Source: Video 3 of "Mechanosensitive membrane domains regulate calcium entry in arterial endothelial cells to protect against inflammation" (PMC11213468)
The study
The authors culture confluent monolayers of human aortic endothelial cells (HAECs), expose them to controlled laminar flow in perfused chamber slides, and study how flow relates to the organisation of the cell membrane, calcium signalling and inflammatory state.

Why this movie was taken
It is part of the basic description of calcium in live cells under sustained high flow. The HAECs express the calcium sensor GCaMP (brighter when free intracellular calcium rises) and had been under unidirectional laminar flow (20 dynes/cm2) for 48 h, so they are elongated along the flow; flow continues during imaging. No drug is mentioned for this recording. It is a single widefield fluorescence panel, with GCaMP shown in a gold colour table. One cell is outlined in green (whole cell); a black outline marks its downstream end, at the right, which implies flow from left to right. Parts of neighbouring cells are visible. The recording lasts 15 min; the methods give one image every 3 s. No clock is printed. Scale bar 20 µm.

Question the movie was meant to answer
Does calcium change over time in a cell under steady high flow and, if so, where in the cell and with what pattern?

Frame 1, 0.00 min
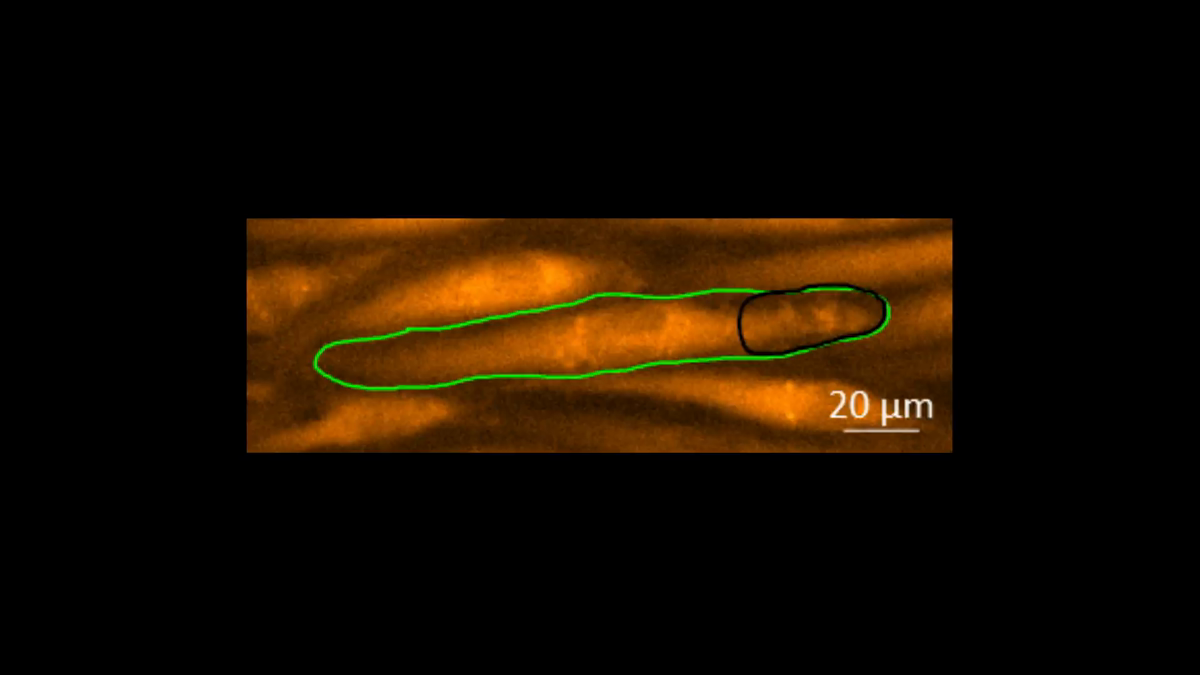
These human aortic endothelial cells have adapted to two days of steady laminar flow by lying along it. The outlined cell is roughly 150 µm long and 20 µm wide, tightly flanked by similarly aligned neighbours. From other work, endothelial cells under shear release ATP and open channels such as P2X4 and Piezo1, often around caveolae. Calcium then enters, and IP3 receptors on the ER can amplify the rise before SERCA and plasma-membrane pumps clear it. Such signals feed eNOS and other flow responses. The flow is not switched on here, so the test is whether an already adapted cell keeps signalling, and whether its downstream end, marked separately, behaves differently from the rest.

At this moment the cell appears to be near rest: GCaMP is modest, with no sharp front or intense flare. Signal is strongest through the middle and weaker toward both ends, including the downstream tip, where only a few small patches stand out. In widefield, the thicker cell centre collects more sensor, so this gradient need not be a calcium gradient. Likewise, the brighter neighbours may simply express more GCaMP or may hold higher calcium. One frame cannot separate these; change over time within the same region can.

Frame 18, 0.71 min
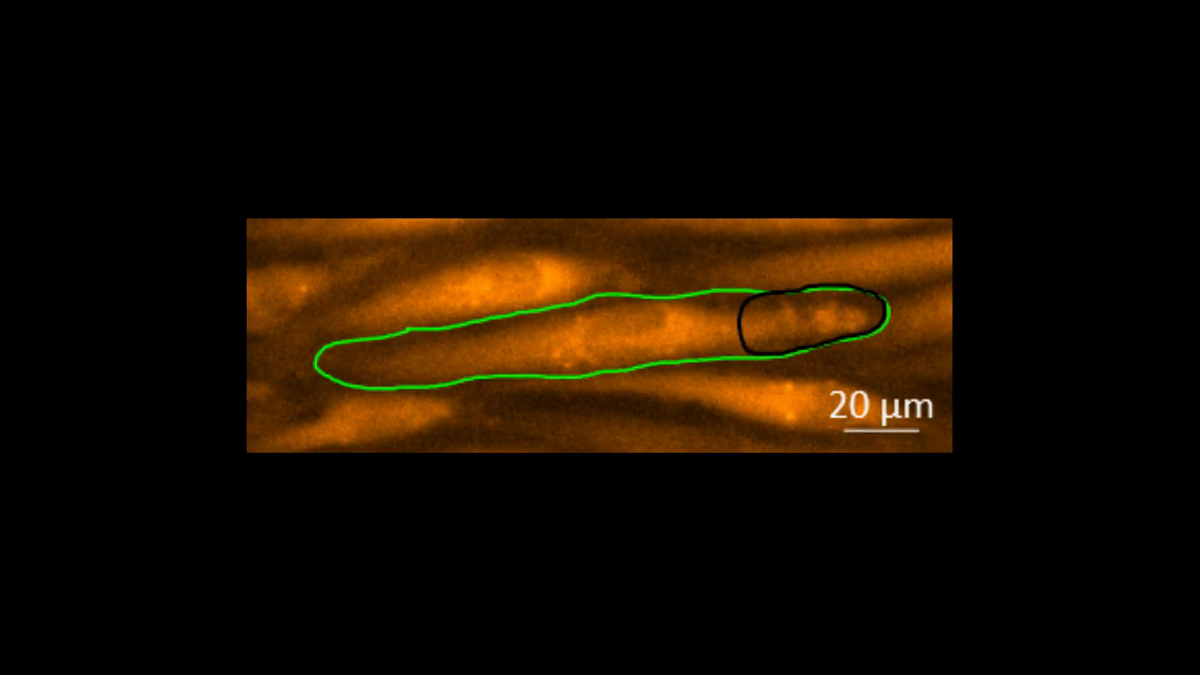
The downstream end of the cell produces a small local calcium rise while the rest stays near rest. GCaMP there is steady at 0.25 min and brighter from 0.50 min, both in the patch nearest the tip and in the tapering cytoplasm just beyond it; the older patch upstream does not join in. The upstream end, mid-cell and neighbours show no matching rise, so a change in illumination or focus across the field is unlikely, and no wave travels between mid-cell and tip. The scene refreshes only every 15 s, so this rise is a single sample and neither its speed nor its duration can be read.

A rise confined to roughly 10 µm at one end fits brief channel opening at the downstream membrane, perhaps with a little IP3-receptor release, held local by buffers and pumps. GCaMP cannot tell these sources apart, and a small movement of the thin tip could contribute. One faint event does not yet establish a preferred site.

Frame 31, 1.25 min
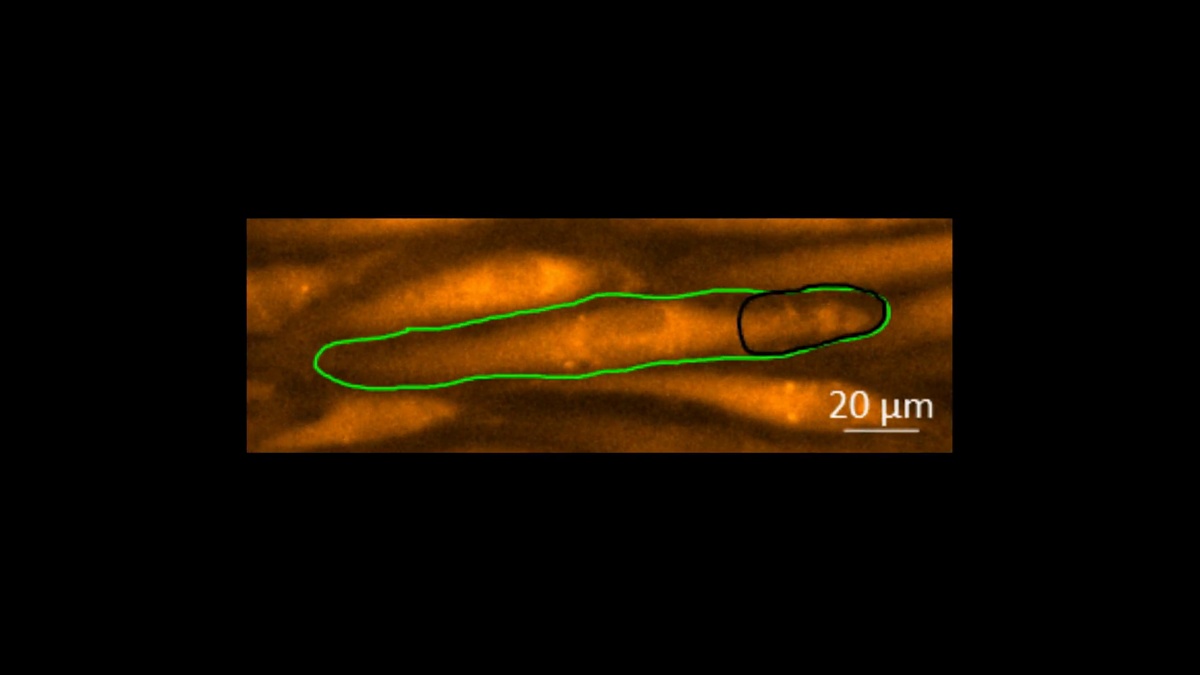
The downstream end now fires a much stronger calcium transient at the same site and clears it within 15 s of being seen. The small earlier rise has faded by 0.75 min. At 1.00 min GCaMP flares from the patch nearest the tip into the tapering cytoplasm beyond it, over about 13 µm at half height and roughly eight times as strongly as the earlier rise, with only a weak lift in the older patch upstream. By 1.25 min it is back at baseline. The whole event therefore lasted less than 30 s. The mid-cell, upstream end and neighbours stay steady.

The return to the same patch makes a preferred site more likely, and a rise this large is hard to explain by tip movement. Its width exceeds what one channel cluster usually produces, so entry through several channels, perhaps amplified by nearby IP3 receptors, is a reasonable guess. The signal does not become a wave, perhaps because receptors upstream are not primed by enough IP3, while buffers and pumps remove calcium at the edge. Full recovery by the next sample means that entry or release stopped and that SERCA and plasma-membrane pumps then cleared the calcium quickly.

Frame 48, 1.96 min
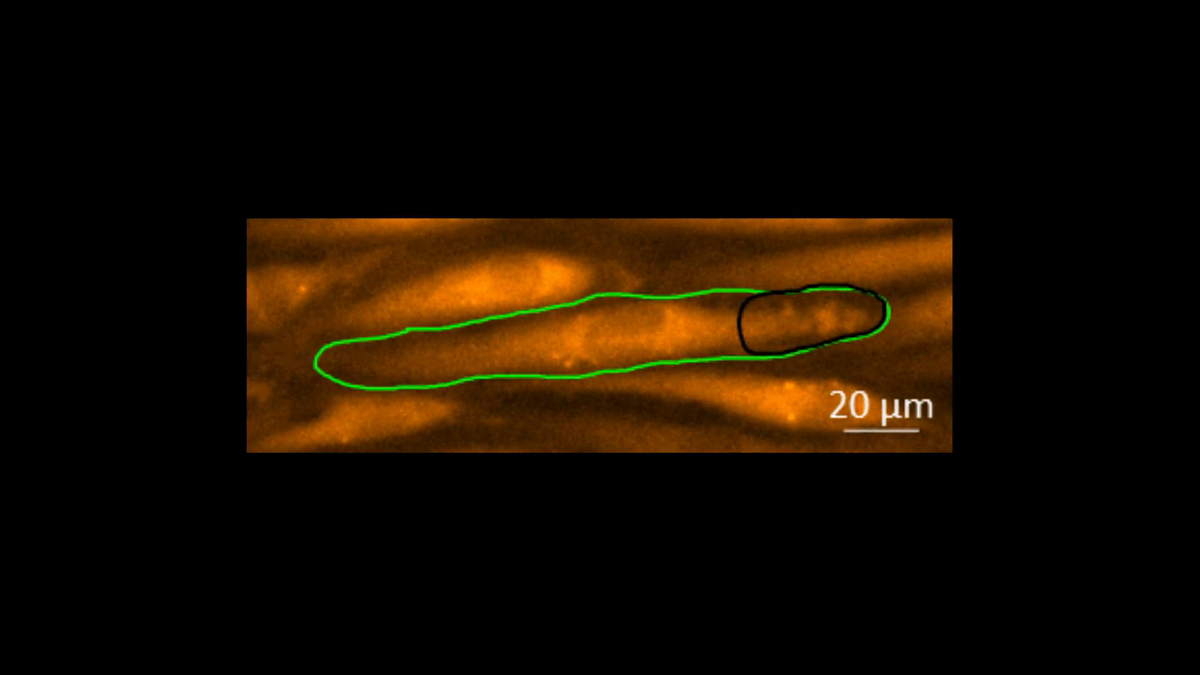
The downstream end stays at rest for about half a minute after its strong transient. Its two small patches remain visible but do not brighten, join or flare at 1.50 or 1.75 min, and the mid-cell, upstream end and neighbours hold steady. Under constant flow, then, this end signals in separate bursts rather than holding calcium high. With one sample every 15 s, a burst much briefer than the last could still pass unseen.

The pause could be a recovery period, in which IP3 receptors leave their calcium-inhibited state and SERCA refills the local ER. Equally, the trigger, such as local ATP or channel opening, may simply have lapsed; a quiet spell cannot tell these apart.

The only other change is in the small bright grains beside the mid-cell's lower edge, which shift and change shape by a micrometre or two. These are probably vesicles or other organelles moving within the cell, since the surrounding cytoplasm shows no calcium rise.

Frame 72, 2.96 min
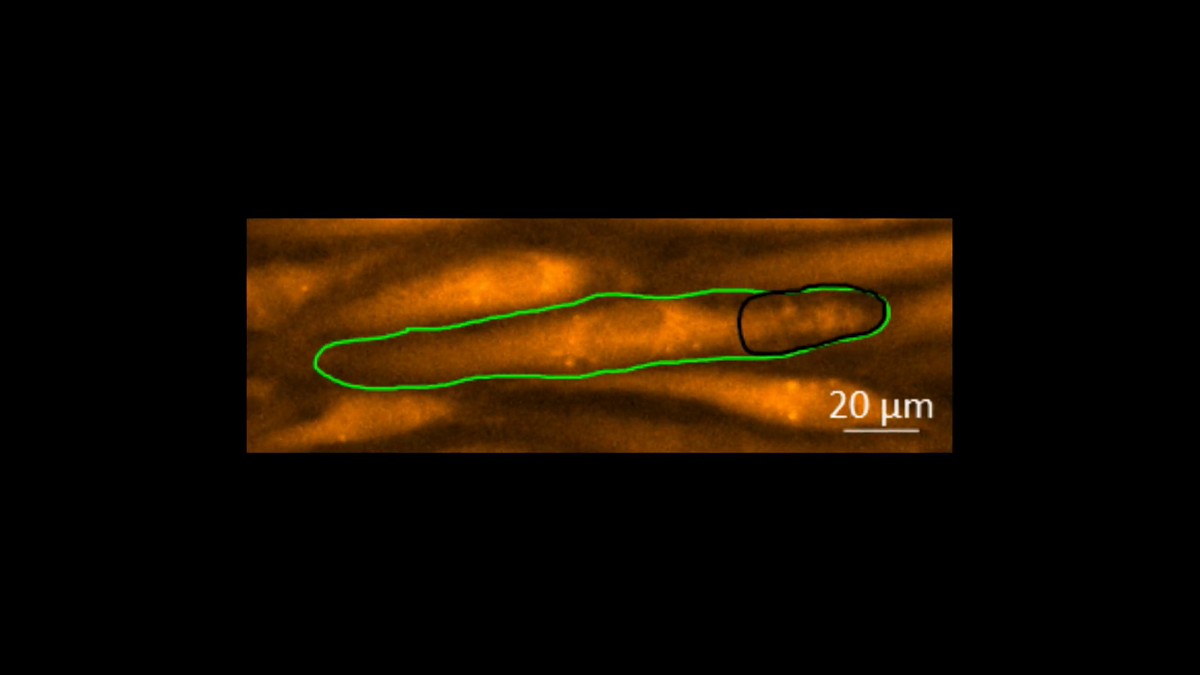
The downstream end fires a second full calcium burst at the same site, again without recruiting the rest of the cell. GCaMP is at rest at 2.00 min, high at 2.25 min, still slightly raised at 2.50 min and at baseline by 2.75 min, so calcium takes 15 to 30 s longer to clear than it did after the larger first burst. The rise is about a third as strong as that burst and fills about 10 µm, leaning into the tapering cytoplasm beyond the patch nearest the tip. The older patch upstream, the mid-cell and the neighbours show no matching rise.

Three rises at one place, including the faint first one, now support a standing signalling site, probably channels at the downstream membrane close to ER carrying IP3 receptors. A smaller burst with a slower tail suggests a little entry or release continued while pumps worked. The gaps are uneven: about 30 s, then about 75 s. That suits chance triggering better than a regular pacemaker, although a longer recovery after the large burst would also fit.

By 2.75 min the tip is slightly dimmer than before, but so are other areas, so bleaching may contribute.

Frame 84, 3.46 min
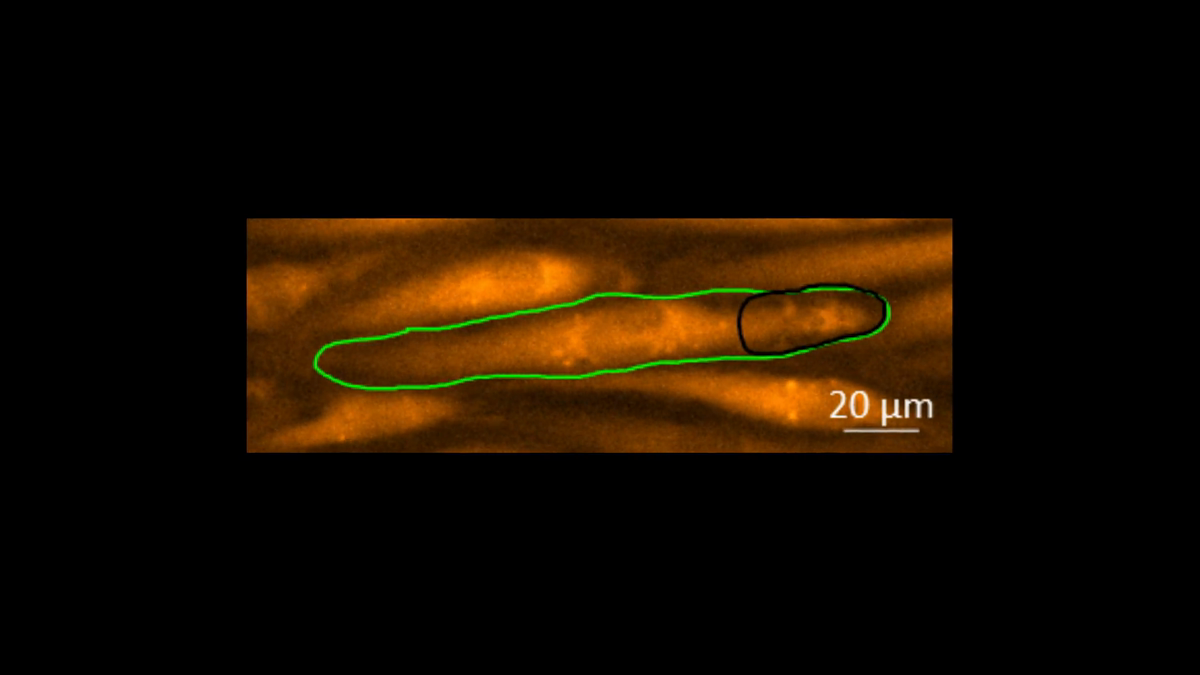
The downstream end shows a weaker calcium rise, centred on the patch nearest the tip. GCaMP there is at rest at 3.00 min and higher by 3.25 min, as is the cytoplasm just upstream in the gap between the two patches; the older patch beyond it hardly changes. The mid-cell, upstream end and neighbours stay steady. The rise is about half as strong as the last burst and closer to the faint event at 0.50 min.

This fits a graded site, where a few channels or IP3 receptors near the tip open without recruiting the next cluster. A single sample cannot say whether this is a small continuing influx or one brief release. The patch also has an angular shape, so a fold or organelle gathering sensor there could contribute; a return to baseline would favour calcium.

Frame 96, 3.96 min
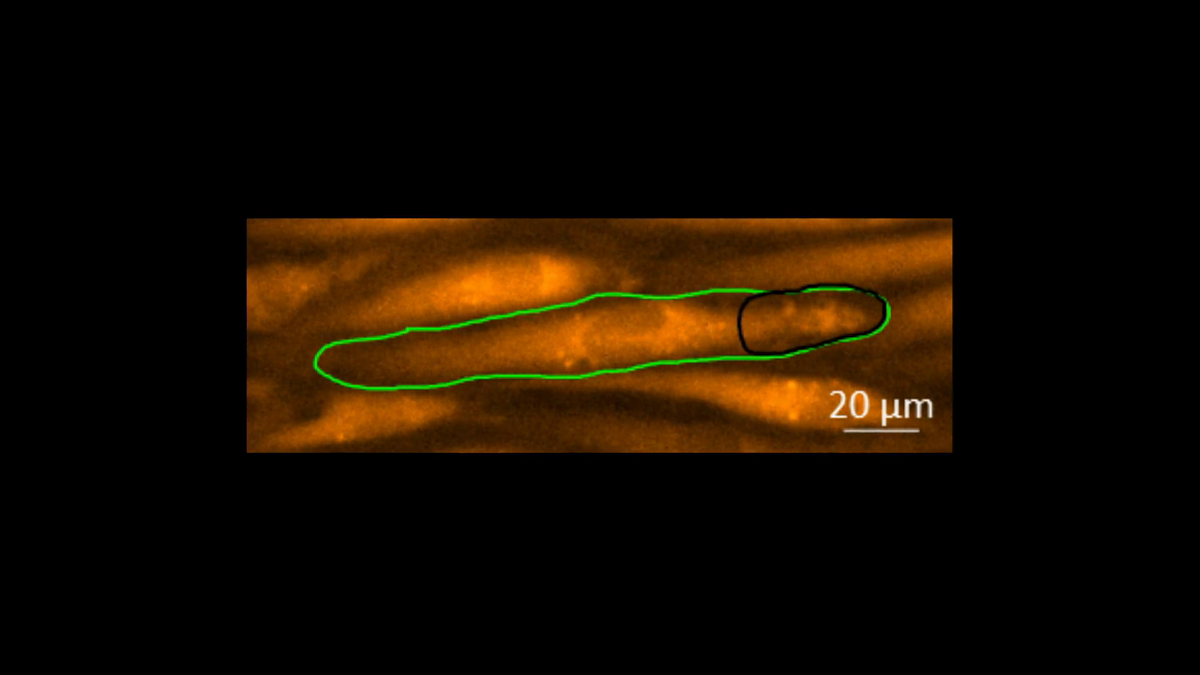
The downstream end keeps its weak calcium rise for another sample and only then begins to settle. GCaMP in the patch nearest the tip is as high at 3.50 min as at 3.25 min, with a slight gain in the tapering cytoplasm beyond it, and is lower but still above rest at 3.75 min. The older patch upstream stays faint, and the mid-cell, upstream end and neighbours hold steady. This decline favours a small calcium rise over a purely fixed fold or organelle, although uneven thickness or sensor probably still sets part of the patch's resting brightness.

The weak rise therefore outlasts the strong ones: it fills three samples, at least 30 s, whereas the first full burst was gone by the next sample. One guess is that a small influx persisted and tapered off while pumps kept working, rather than a large release stopping abruptly. The site can evidently be weakly active without building into a full burst, perhaps because too few nearby IP3 receptors were ready to open.

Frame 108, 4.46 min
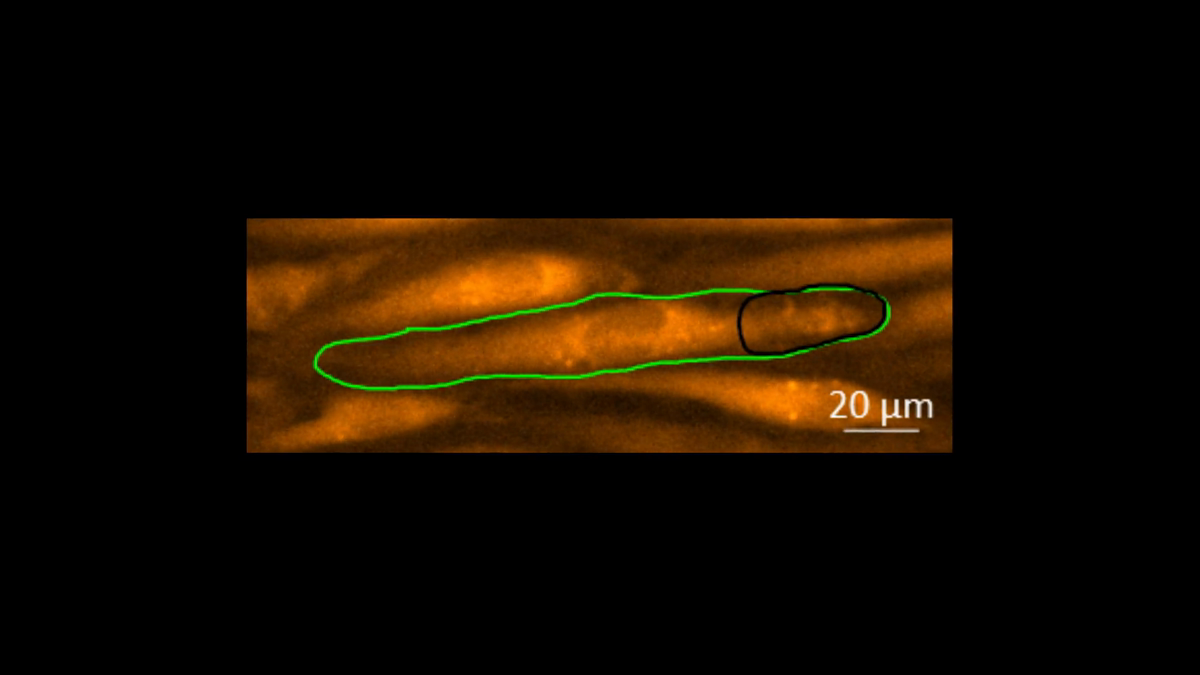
The downstream end finishes its return to rest and fires no burst. GCaMP in the patch nearest the tip falls to its resting level by 4.00 min and stays there at 4.25 min. The patch upstream stays faint, and the mid-cell, upstream end and neighbours show no calcium rise.

As the weak rise ends, the margin of the tip and the cytoplasm at the base of the downstream region also become slightly dimmer than before the event, while the patch itself simply returns to rest. Calcium is the likelier cause of the patch's rise and fall, since it returned to its starting level. The dimmer surroundings may instead reflect a slight change in the shape or thickness of the thin tip. Since flow has not changed, the fall in the patch probably reflects channels or IP3 receptors closing while pumps clear the remaining calcium. The last full burst was about two minutes ago, so steady shear alone evidently does not set a regular rhythm at this site.

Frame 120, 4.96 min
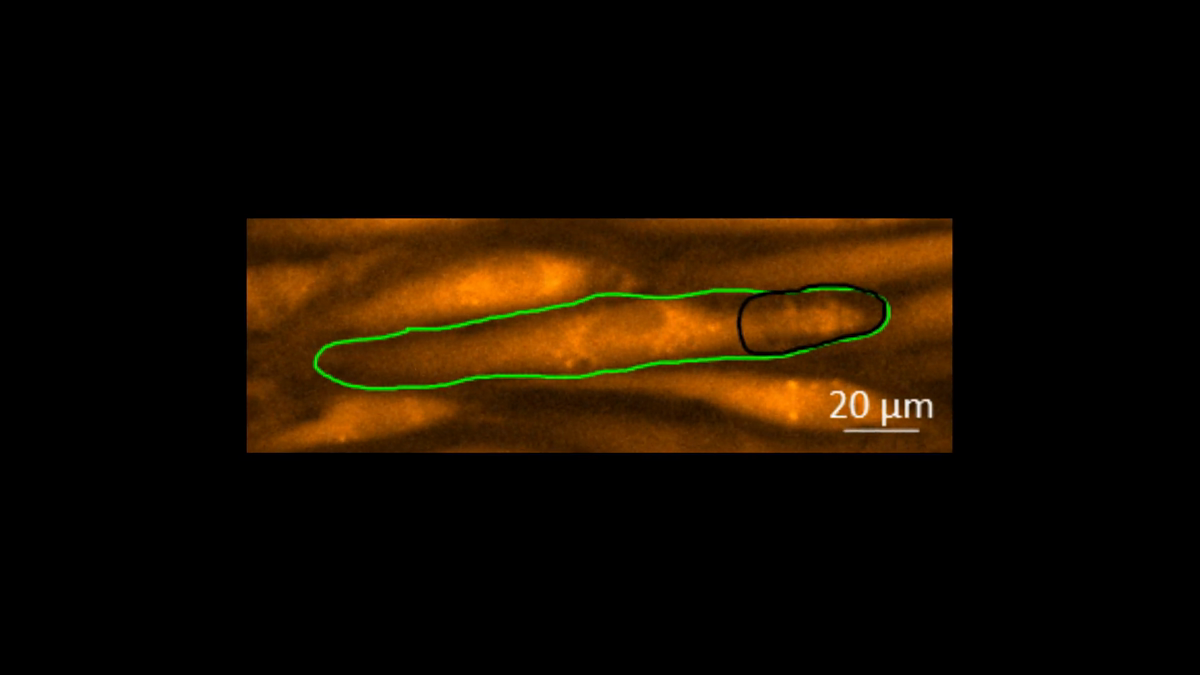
The downstream end produces another weak calcium rise. GCaMP is at rest at 4.50 min; by 4.75 min it is higher in the patch nearest the tip, in the tapering cytoplasm beyond it and in the gap toward the older patch, so the two patches partly run together. The strong bursts filled the same cytoplasm far more brightly. The mid-cell and upstream end show no matching rise, and the neighbours do not brighten.

A rise spanning the tip but missing from the rest of the cell is hard to assign to focus, because grains and the nuclear border elsewhere stay as sharp as before. Low influx or scattered IP3-receptor openings, nearly matched by buffering and pumping, would let calcium spread a little across the tip without triggering larger release. Its size is close to the weak rises at 0.50 and 3.25 min, so weak events seem to be a regular part of this site's activity. A rise well above this level at the same place would suggest that such activity can build.

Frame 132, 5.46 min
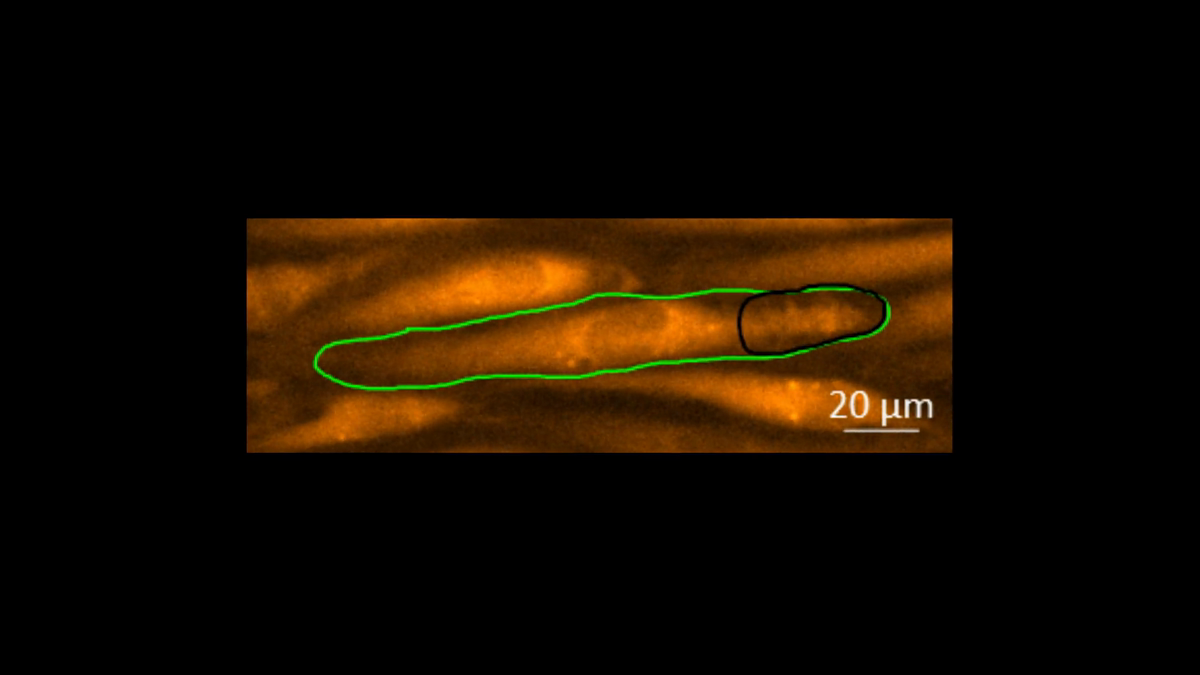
The downstream end fires its third full calcium burst at the same site, about 2.75 min after the second. GCaMP jumps from the weak rise at 4.75 min to its strongest level so far at 5.00 min and is almost back to rest by 5.25 min. The cytoplasm is bright over about 17 µm at half height, most strongly around the patch nearest the tip, with a weaker shoulder upstream. The mid-cell, upstream end and neighbours do not respond.

This gradient suggests that calcium enters or is released mainly near the tip. It then probably spreads inward by diffusion or weak IP3-receptor recruitment, and buffers and pumps stop it before a wave forms.

The weak rise one sample earlier may have been low-level influx that helped bring IP3 receptors to threshold; the tip afterwards is slightly dimmer than just before, which fits. One such sequence could be coincidence, since the weak rise at 3.25-3.75 min led to no burst. With flow steady, the uneven gaps still point to irregular local triggering, with ER refilling perhaps allowing this large response.

